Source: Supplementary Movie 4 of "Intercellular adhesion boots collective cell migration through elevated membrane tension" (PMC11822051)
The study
The authors put an artificial, light-switchable adhesion protein (Cph1-PM) on the surface of MDA-MB-231 human breast cancer cells, which lack E- and N-cadherin and adhere weakly to each other. Cph1-PM binds Cph1-PM on neighbouring cells under red light and lets go under far-red light. It has no intracellular part to link it to the actin cytoskeleton. They test how such adhesions affect cell migration.

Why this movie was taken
To test switching the adhesions during migration. A confluent layer of Cph1-PM-MDA cells, given the cofactor phycocyanobilin, was scratched with a pipette tip and filmed in phase contrast (10x, no fluorescent marker), one frame every 10 min. Single panel; the cell-free wound lies between cell sheets at top and bottom. The printed clock (h:min) runs from -06:00 (Red) to 16:10 (Far-red); zero appears to be the light switch. The title says 12 h of far-red, but the clock runs longer. Scale bar (white, lower right) 100 µm.

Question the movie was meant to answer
Does switching from red to far-red light change how the cells migrate and the wound closes, and if so, how and when?

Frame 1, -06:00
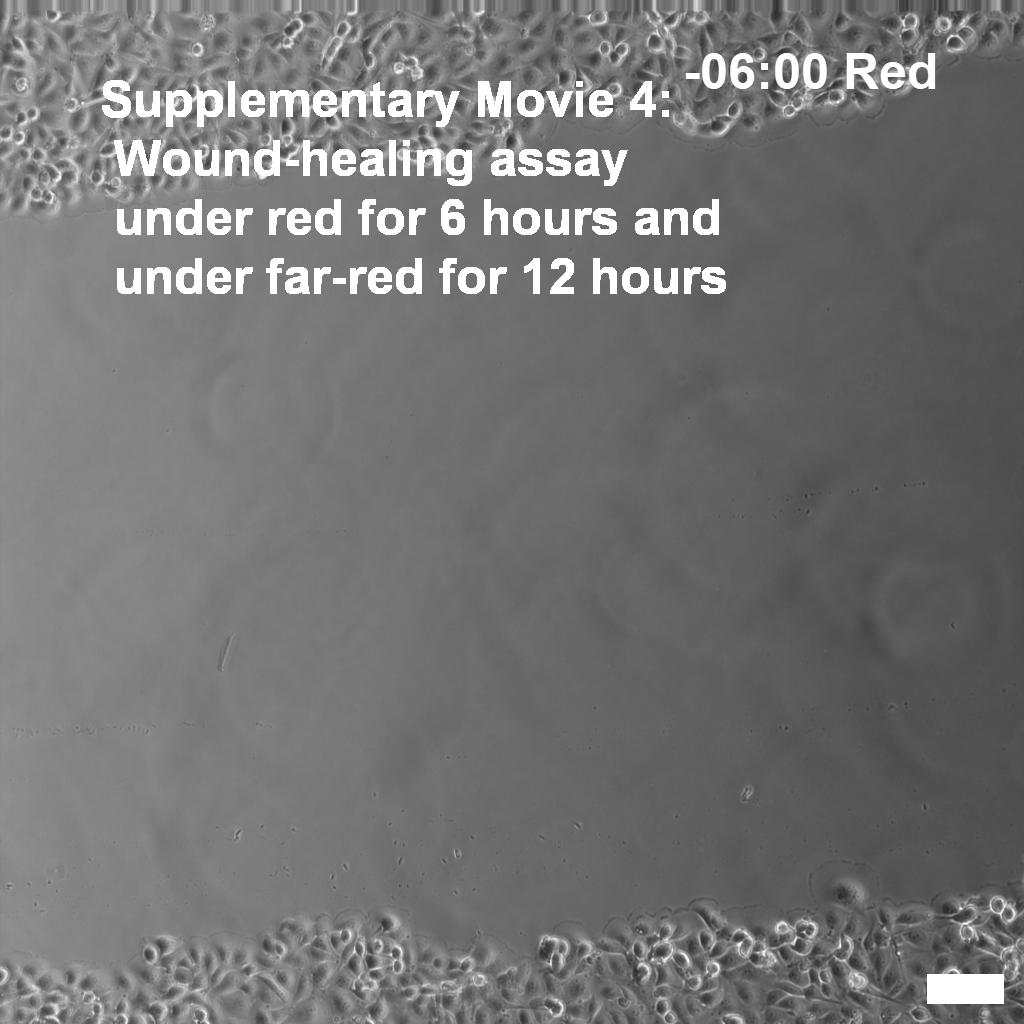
The system is two facing sheets of MDA-MB-231 cells whose scratched edges are free to crawl into bare substrate. These mesenchymal-like cells move by pushing out actin-driven lamellipodia, gripping the substrate through integrins and pulling the rear forward. Lacking E- and N-cadherin, they are known to migrate largely as individuals. Here Cph1-PM supplies the missing contact: under red light it should bind its counterpart on neighbouring cells, but with no intracellular link to actin it cannot pass force directly from one cytoskeleton to the next as cadherin-catenin complexes do. The experiment asks whether this purely extracellular glue is enough to make cells advance together, and whether far-red release then frees them.

At the start of the red period, the sheets are densely packed and the wound, roughly 1 mm across, holds no detached migrating cells. The edge cells have already sensed free space: thin, broad lamellipodia fan out from both margins, the widest from one large, spread cell on the lower edge. Rounded, phase-bright cells in the sheets are probably dividing, or damaged or loosely attached after scratching. Phase contrast does not show Cph1-PM bonds, so adhesion must be inferred from whether neighbours stay together as they move.

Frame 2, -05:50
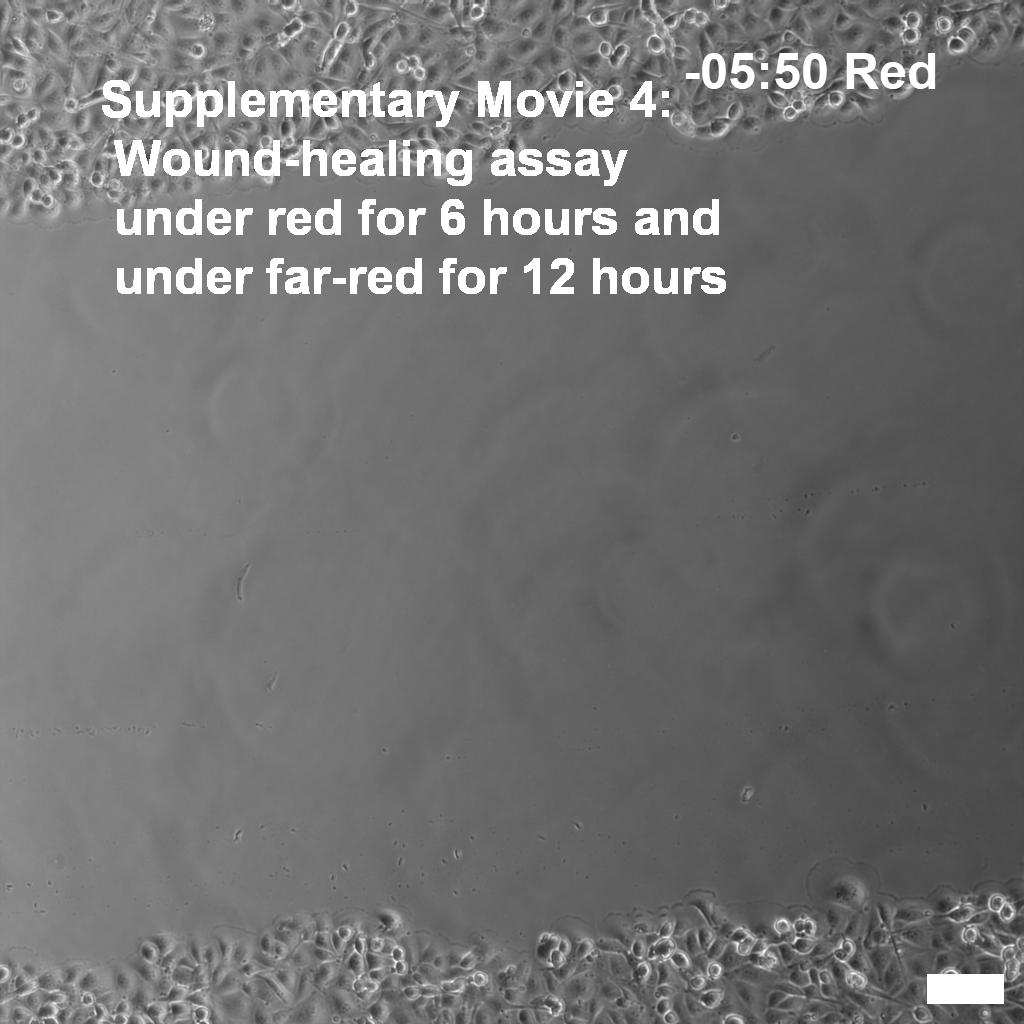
The two sheets barely move in these ten minutes. Edge cells keep their lamellipodia spread over the bare substrate, including the large cell on the lower margin, but cell bodies stay in place and none leaves its neighbours. This fits the slow part of the crawling cycle: actin can remodel a lamellipodium within minutes, whereas moving a whole cell forward also requires new integrin adhesions to mature and the rear to release. MDA-MB-231 cells typically crawl a few tenths of a micrometre per minute, so only a few micrometres of advance would be expected here, well under one cell length.

The intact margins therefore cannot yet be credited to Cph1-PM bonds, because weakly adherent cells would probably also look this way so soon. The small objects that appear or shift in the wound are most likely drifting debris, not cells escaping from the sheets.

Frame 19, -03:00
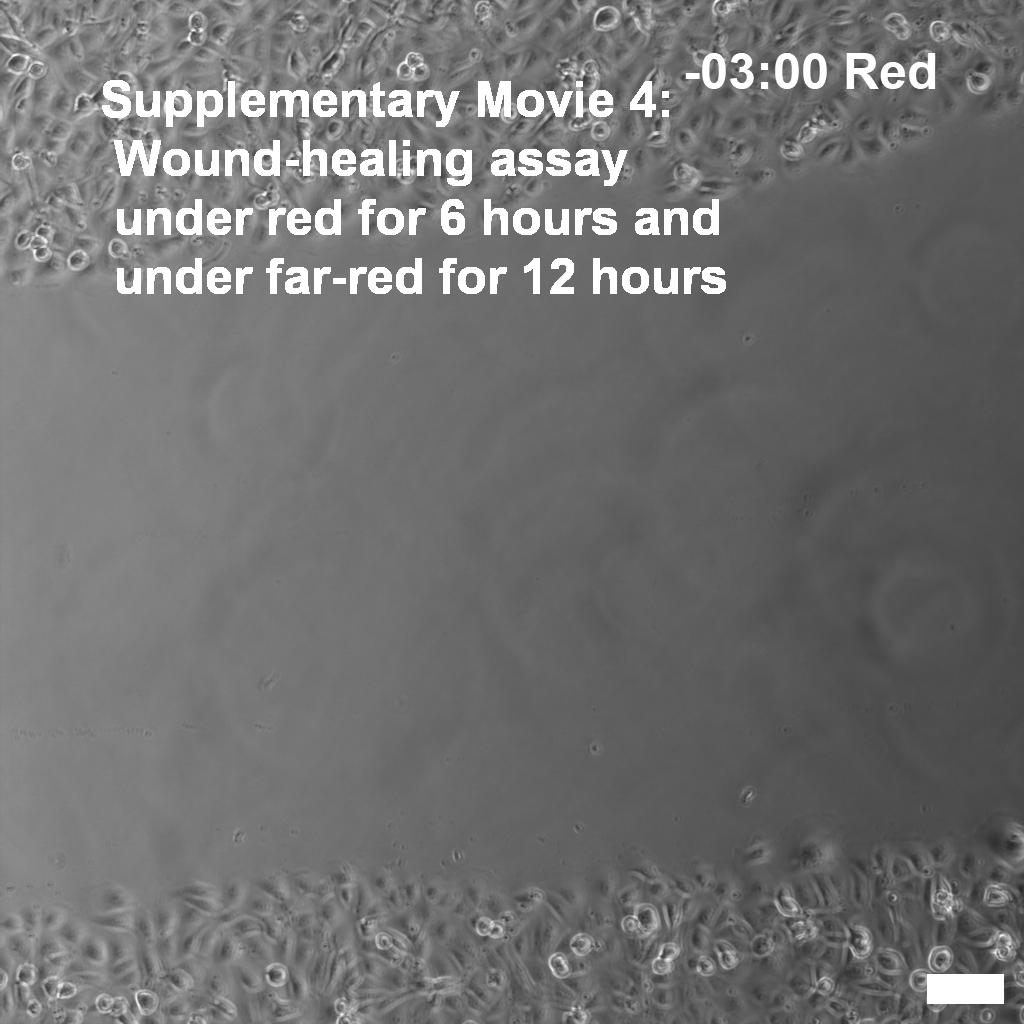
Both sheets are now migrating into the wound. Over 170 minutes each margin advances roughly 45–85 µm, or about 0.3–0.5 µm/min, narrowing the gap by 100–145 µm. Progress is gradual on both sides, with no obvious burst. Proliferation could add little in under three hours, so crawling must account for most of it. In the lower sheet, cells behind the edge look flatter and drawn out toward the gap, which would fit several rows being polarised, but the image has also drifted out of focus, so their shapes are a weak guide; the advance of the margin itself is clear.

The large spread cell does not act as a lasting leader: it moves forward and sideways, but its neighbours nearly catch up. One elongated cell beside it now sits just ahead of the margin, perhaps still touching through thin lamellae. Otherwise no cells have scattered into the wound. This cohesion fits Cph1-PM bonds holding neighbours together under red light, but crowding and contact inhibition of locomotion could also drive weakly adherent cells outward as a front. The far-red phase will test this.

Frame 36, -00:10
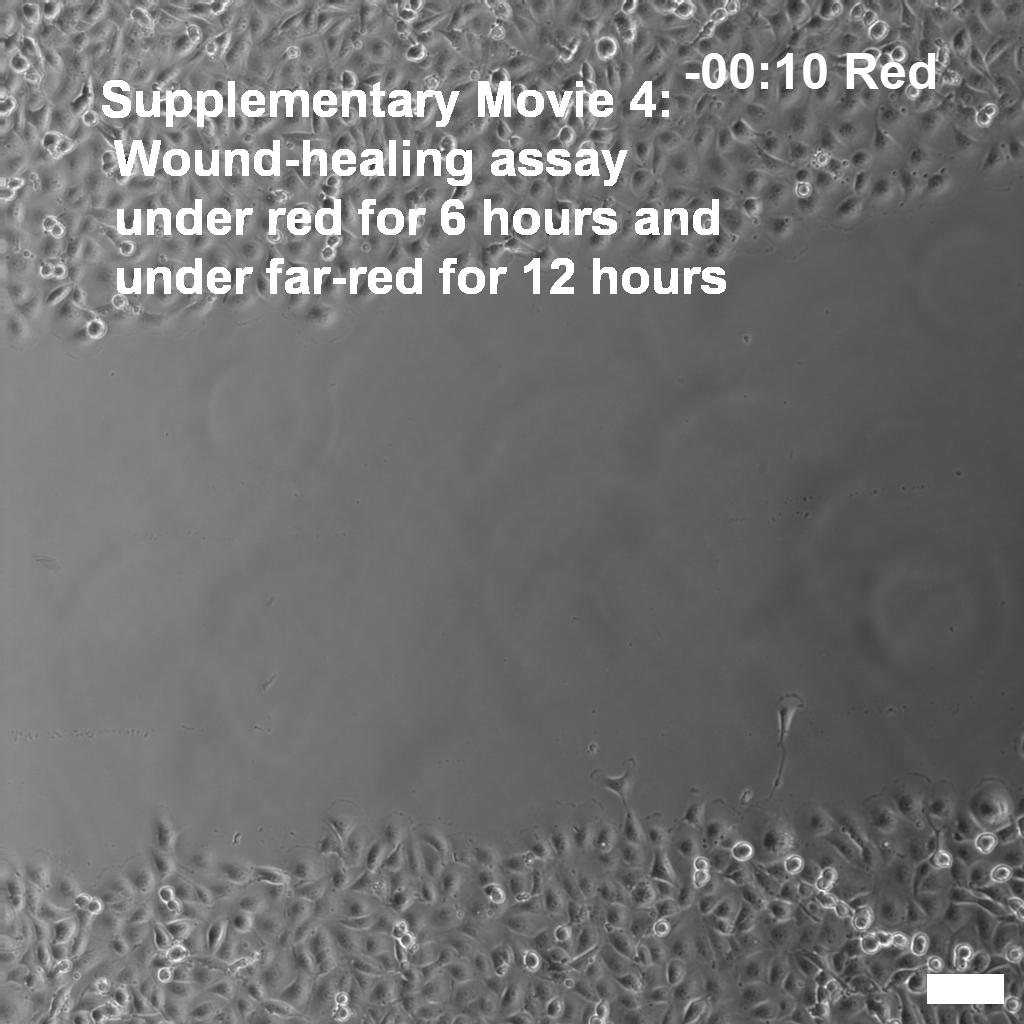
The sheets keep crawling forward under red light, and a few edge cells now outrun them, so Cph1-PM adhesion does not hold every cell at the front. Each margin advances about 45–80 µm in 170 minutes, roughly the earlier pace.

The elongated cell noted before polarises strongly, with a fan-shaped lamellipodium in front and a long, thin tail behind. Its body travels about 170 µm, near 1 µm/min or twice the sheet's speed. The tail seems to reach the sheet until about -00:40, then ends short of it, so the cell has apparently broken free. Either Cph1-PM bonds or integrin grip on the substrate could have held that tail back.

A second cell to its left extends after -01:40 but soon stalls, its front split into two competing lamellipodia while its rear stays in the sheet. Most neighbours still advance together. Far-red light should therefore be judged by whether such escapes become more frequent, since they already occur under red.

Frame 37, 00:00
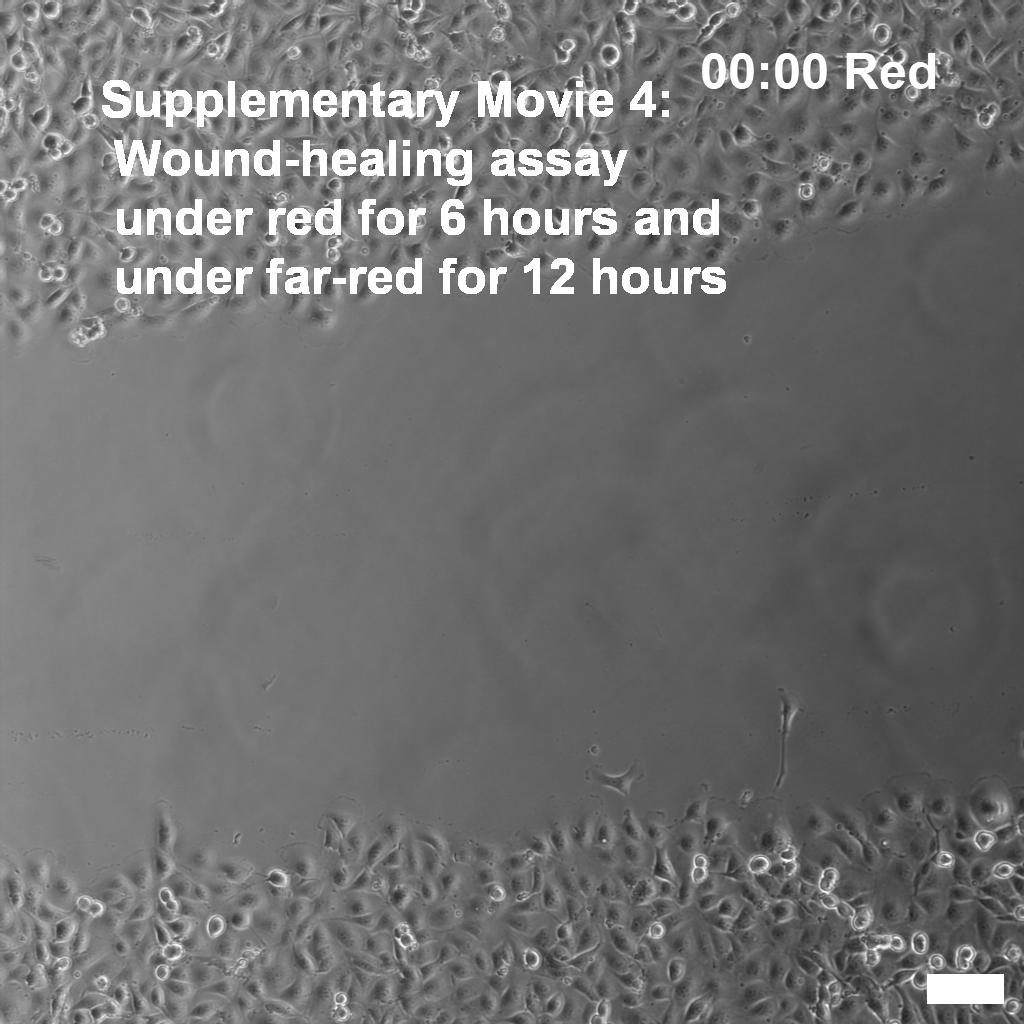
The forked edge cell has now come free of the lower sheet, a second escape while the clock still reads Red. The thin neck joining its rear to a cell at the margin is gone, leaving a compact cell in the wound with its two opposing lamellipodia still spread. After a long stall, this loss within ten minutes suggests that a stretched connection gave way and recoiled, probably helped by actomyosin contraction. Cph1-PM bonds or integrin adhesions could each have been the weak point, and phase contrast cannot tell which.

The earlier escapee's broad front lamellipodium has narrowed and it advances only a few micrometres with its tail still extended, as if remodelling its front. The sheets themselves scarcely move, as expected over ten minutes.

Two detached cells now form the baseline for the far-red phase. Red-light adhesion has allowed a mostly cohesive advance but did not prevent escape, and this release cannot be credited to far-red.

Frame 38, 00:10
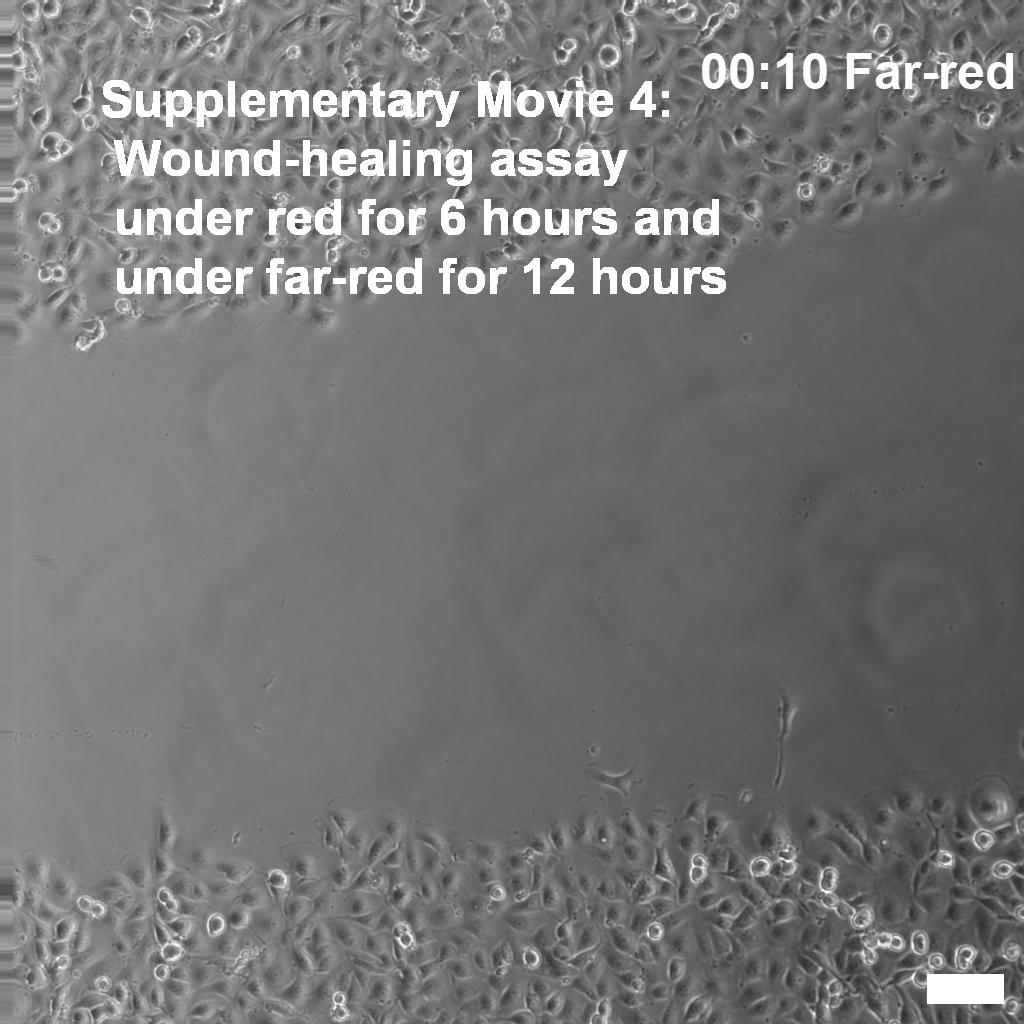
The cells have now entered the far-red phase, but the sheets show no immediate mechanical response. Far-red should drive Cph1 back to its non-binding state, probably within minutes, so many Cph1-PM bonds may already be open. Still, neither margin recoils or breaks apart, no further cell escapes, and the fronts hardly move. Cells remain anchored to the substrate by integrins and crowded by their neighbours, so losing a bond need not separate them at once. The lack of recoil also suggests that Cph1-PM contacts were not carrying much tension across the sheets, though partial release or residual adhesion could look the same.

The two detached cells stay nearly in place. The elongated one keeps its narrow front and long tail, so its slowdown began before the switch. At the upper margin, the cell that had rounded up before the switch and became blebbed and two-lobed at 00:00 stays two-lobed, so it is most likely dividing rather than dying. The blurred strip along the left border is an image-alignment artefact, not cell rearrangement. Any effect on migration must be sought over hours.

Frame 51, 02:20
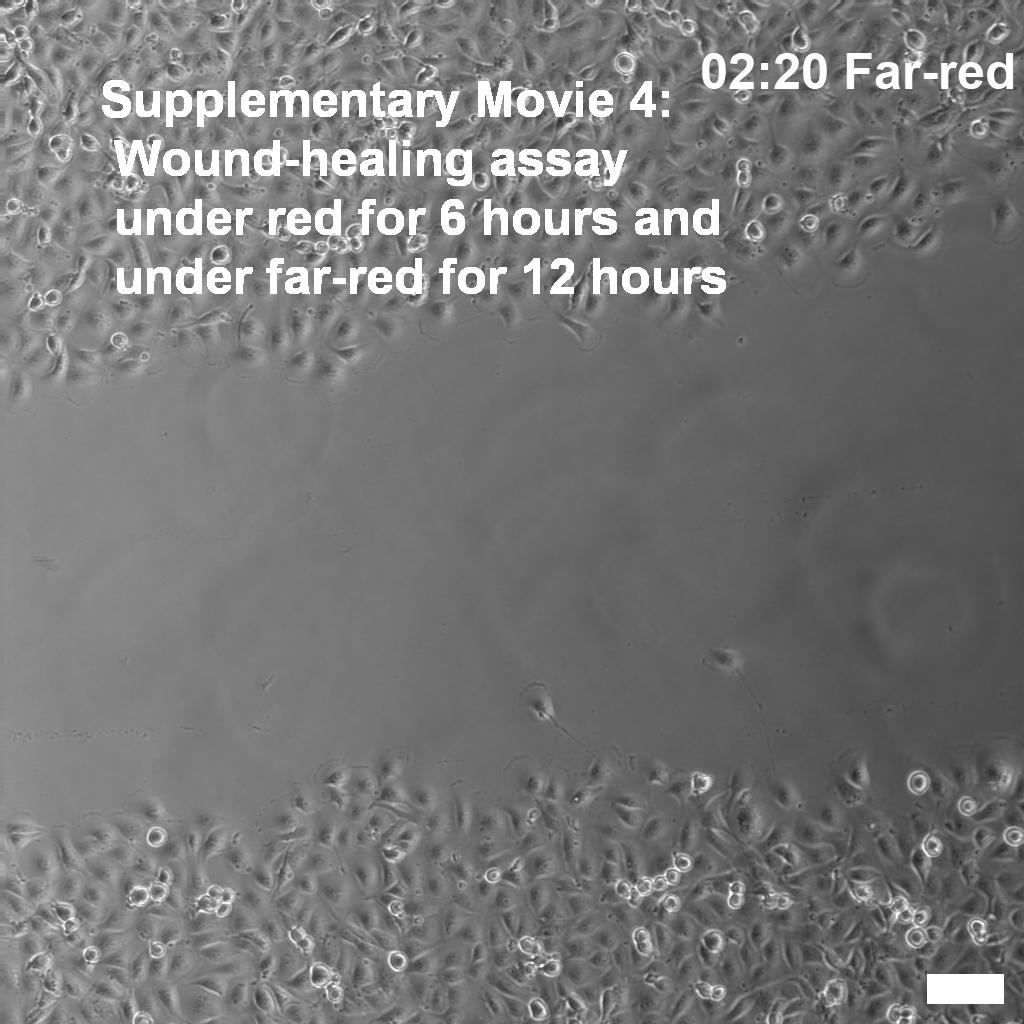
Under far-red light the sheets still advance as largely continuous fronts, though not evenly. Over 130 minutes the gap narrows by about 80–130 µm toward its left end, at least the red-light pace, but only 60–85 µm toward its right end, about 30–40 µm/h against nearly 50 before. That partial slowing could reflect lost Cph1-PM holding, or ordinary variation along the front. No further cell separates into the wound, so releasing Cph1-PM has not scattered the edge within two hours. Substrate traction, crowding and contact inhibition of locomotion probably suffice to keep the sheets moving outward. The two-lobed cell at the upper margin separates into two round daughters by 00:30–00:50, which flatten back into the edge by about 01:30, confirming division.

The two earlier escapees resume crawling. The forked cell stays split until about 00:30, then commits to one front, with actin protrusion presumably winning on one side, and travels roughly 140 µm (about 1 µm/min). The elongated cell rebuilds a fan-shaped lamellipodium by 00:50 and moves about 100 µm. Its tail thins and lengthens while its far end stays nearly fixed on bare substrate, favouring integrin-anchored retraction fibres over Cph1-PM as the restraint. Their recovery follows the switch, but both were already free, so ordinary repolarisation could explain it.

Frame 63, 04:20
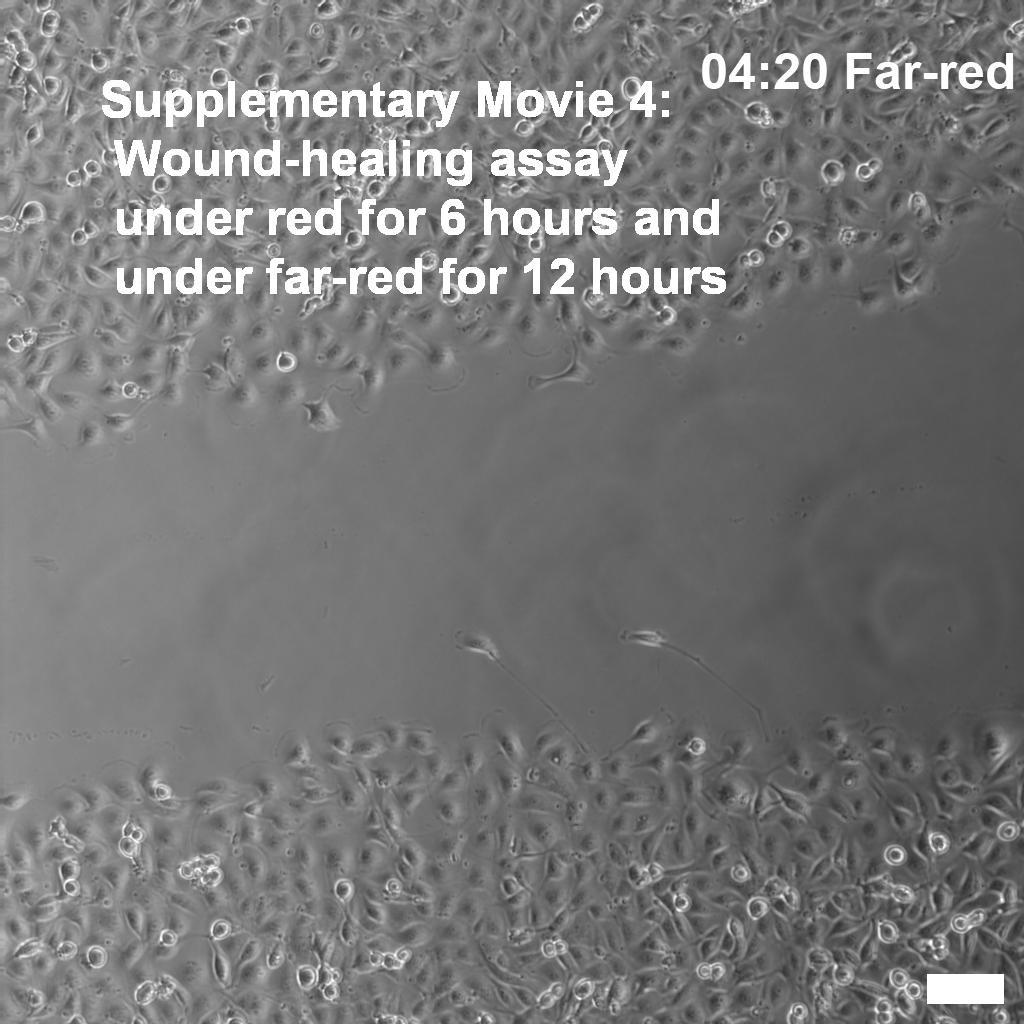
More than four hours into far-red, the cells still close the wound mainly by substrate crawling, with no delayed scattering. Over two hours the upper front gains roughly 55–70 µm and most of the lower about 40–50 µm, near the red-light pace, so the partial slowing seen earlier has not persisted everywhere. The upper edge is becoming more uneven: one cell pushes out, then turns and spreads along the margin while a stalk still links it to the sheet, and another projects ahead to the left. Opened Cph1-PM bonds could allow such individual turning, but weakly adherent edge cells also do this spontaneously, and neither has clearly detached.

The two escapees crawl obliquely leftward, covering about 110 µm each (0.9 µm/min). Both now trail tails of roughly 180–200 µm whose far ends stay put, so rear release lags behind frontal protrusion. The lower front has meanwhile advanced onto those far ends, so they may now touch or stick to its edge cells, and integrin anchorage is no longer the only possible hold. After 04:00 the leading cell's broad lamellipodium collapses to a narrow tip and its body swings further sideways, probably the start of another repolarisation.

